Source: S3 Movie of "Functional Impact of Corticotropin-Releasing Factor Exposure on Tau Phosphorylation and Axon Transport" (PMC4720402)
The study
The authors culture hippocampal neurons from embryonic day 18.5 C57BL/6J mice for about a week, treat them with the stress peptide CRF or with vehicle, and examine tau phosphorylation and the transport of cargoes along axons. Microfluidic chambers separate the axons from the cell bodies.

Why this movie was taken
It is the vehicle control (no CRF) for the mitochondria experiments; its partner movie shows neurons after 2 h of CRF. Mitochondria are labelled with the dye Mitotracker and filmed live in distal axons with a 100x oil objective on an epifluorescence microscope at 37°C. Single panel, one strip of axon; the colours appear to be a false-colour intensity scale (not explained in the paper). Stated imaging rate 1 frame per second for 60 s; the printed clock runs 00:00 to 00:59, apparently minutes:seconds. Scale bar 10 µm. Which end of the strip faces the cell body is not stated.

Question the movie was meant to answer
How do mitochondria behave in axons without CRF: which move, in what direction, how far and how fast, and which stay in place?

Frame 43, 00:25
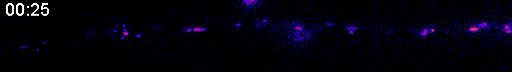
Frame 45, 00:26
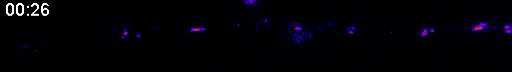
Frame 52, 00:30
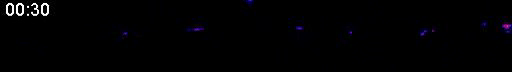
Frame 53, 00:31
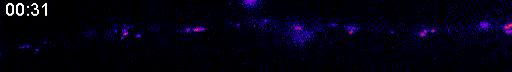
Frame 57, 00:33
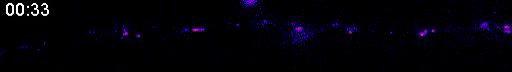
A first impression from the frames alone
A rod seems to lengthen, narrow in the middle, and then separate into two bodies that keep moving apart. Seen: a single rod about 2.5 µm long at 00:00 advances mostly in the first 5 s. It gains a dimmer trailing part by 00:25-00:31, partly rejoins it by 00:35-00:38, and shows a lasting gap from about 00:43. The trailing body then retreats in small steps while the front body holds, so centre-to-centre spacing grows from about 2 to 4 µm. The gap persists in bright frames, so fading does not explain it. Inference: the front of the rod may be held or pulled one way while the rear is pulled back. This could be motor-assisted fission, or two abutting mitochondria coming apart. The temporary rejoining before the final gap is the unusual part, because it suggests a reversible stage in which a thin bridge, a contact or simple apposition still links the two. Known: mitochondrial fission and motility are linked in other cells, but this movie has no fission marker.

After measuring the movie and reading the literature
Mitochondrion appears to part, rejoin, then separate
In one untreated nerve fibre, a small dim mitochondrion emerges from behind a longer one, comes back to it, and then moves away, but the film cannot tell whether one mitochondrion split or two overlapping ones came apart.

Mitochondria in axons are carried by opposing motors, divide, fuse and often slide past each other. In this one untreated axon a bright rod moves right by about 1 µm in the first five seconds, then slows and stops. A dimmer shoulder appears on its trailing side from about frames 16-31. A notch shows at frame 43 but in none of the next 5 distinct images. A gap is present in 4 of 4 images at frames 53-59, is mostly closed at frames 60-73 (gap in 2 of 10), and is present in 18 of 18 from frame 74, clock 00:43. The main body then holds still while the small one retreats at about 0.1 µm/s, reaching 4.1 µm centre to centre.

The event is real. Stationary neighbours barely move, and the gap stays near background in bright frames. The first gap sits on a compression block edge, but the authors' own kymograph, Fig 4A, which appears to come from this axon, draws the same early branch, return and final fork.

What it means is not settled. The tests that would decide, photobleaching or photoactivating one half, or a fission marker, cannot be run on this film. The indirect test, length, is inconclusive. The front alone is nearly as long as the whole rod was early on (1.74 against 1.83 µm), though a body of about 1.0 µm has left, which favours two overlapping mitochondria. Against that, in brightness-matched images the front is shorter in 14 of 17 comparisons (1.73 against 1.89 µm), two colour channels show a larger drop, and one reference spot broadens with time. No second mitochondrion is seen arriving. The trailing side lies slightly low from early on, and the fast mover shows that separate mitochondria can look merged. I put two touching or overlapping mitochondria at about 0.5, true fission at about 0.35 and transient fusion with release at about 0.1.

In the CRF movie, the only other mitochondria film, a small body leaves a brighter mass once without returning, so separation is not special to the control, and the return is seen once only. The source text describes transport only. The nearest work I opened measured fusion and fission between moving and stationary axonal mitochondria in flies with photobleaching checks. Rapid reversible sequences are known in HeLa and MEF cells, and tails that retract or detach in cell lines. This is one ambiguous example of known behaviour.

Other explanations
(a) True fission of one rod, possibly after a stretched or tethered stage, about 0.35. For: one uninterrupted rod at first, no incoming body in the movie or Fig 4A, front shorter in 14 of 17 matched comparisons, roughly constant summed light. Against: the shortening (0.16 µm) is much less than the 1.0 µm departed body. Constant light does not decide, since overlapping bodies in widefield also add.
(b) Transient fusion then fission (kiss-and-run), about 0.1. For: re-contact lasts about 8 s (f60-73) before departure. Against: no test of content exchange; contact alone looks the same.
(c) Codec, fading or drift artefact producing the separation, about 0.05. Against: 18 of 18 late images show the gap, bright frames included; reference spots stable; Fig 4A agrees. Compression does sharpen the edge at x=192 and may make single-frame timings abrupt.
(d) A thin persisting bridge: not excluded; signal between the bodies is close to background, so only a faint one fits. It would modify (a) rather than compete with it.

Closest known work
Nearest opened: PMC4705540 (passages): fusion, fission and combined fusion-fission between stationary and moving axonal mitochondria in Drosophila, 35 events, 0.05 per mitochondrion per minute, checked by size change and photobleaching; described there as similar to rodent axon rates. Same: contact and separation coupled to movement in axons. Different: content exchange was tested there, not here. What is left as new: only this single mouse example, with no test of mechanism.
PMC3359327 (passages): fission followed by fusion, and the reverse, within about a minute in HeLa and MEF cells. Same: rapid reversible sequences. Different: not axons.
PMC10998583 (passages): tail-like tubules drawn from mitochondria retract or divide under tension. Same: a reversible trailing extension. Different: cell lines and a thin tubule; here the rear is a blunt body.
Not opened (unavailable): PMC2771091 (Liu 2009, kiss-and-run) and PMC2686401 (Berman 2009), known here only as cited in PMC4705540.

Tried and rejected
Inverting the false colour with a Fire-like table fitted poorly (mean residual 47); a red + 0.35 blue proxy was used, uncalibrated. Two-Gaussian fits did not reliably separate the bodies while they touched. Summed intensity was set aside as a discriminator because overlapping bodies also add. The length test was repeated at three thresholds, in four channels and with brightness-matched frames; results depend on channel and threshold and do not settle the question. No body was seen entering the rod from either side in the kymographs. Raw unscaled frames are unavailable.

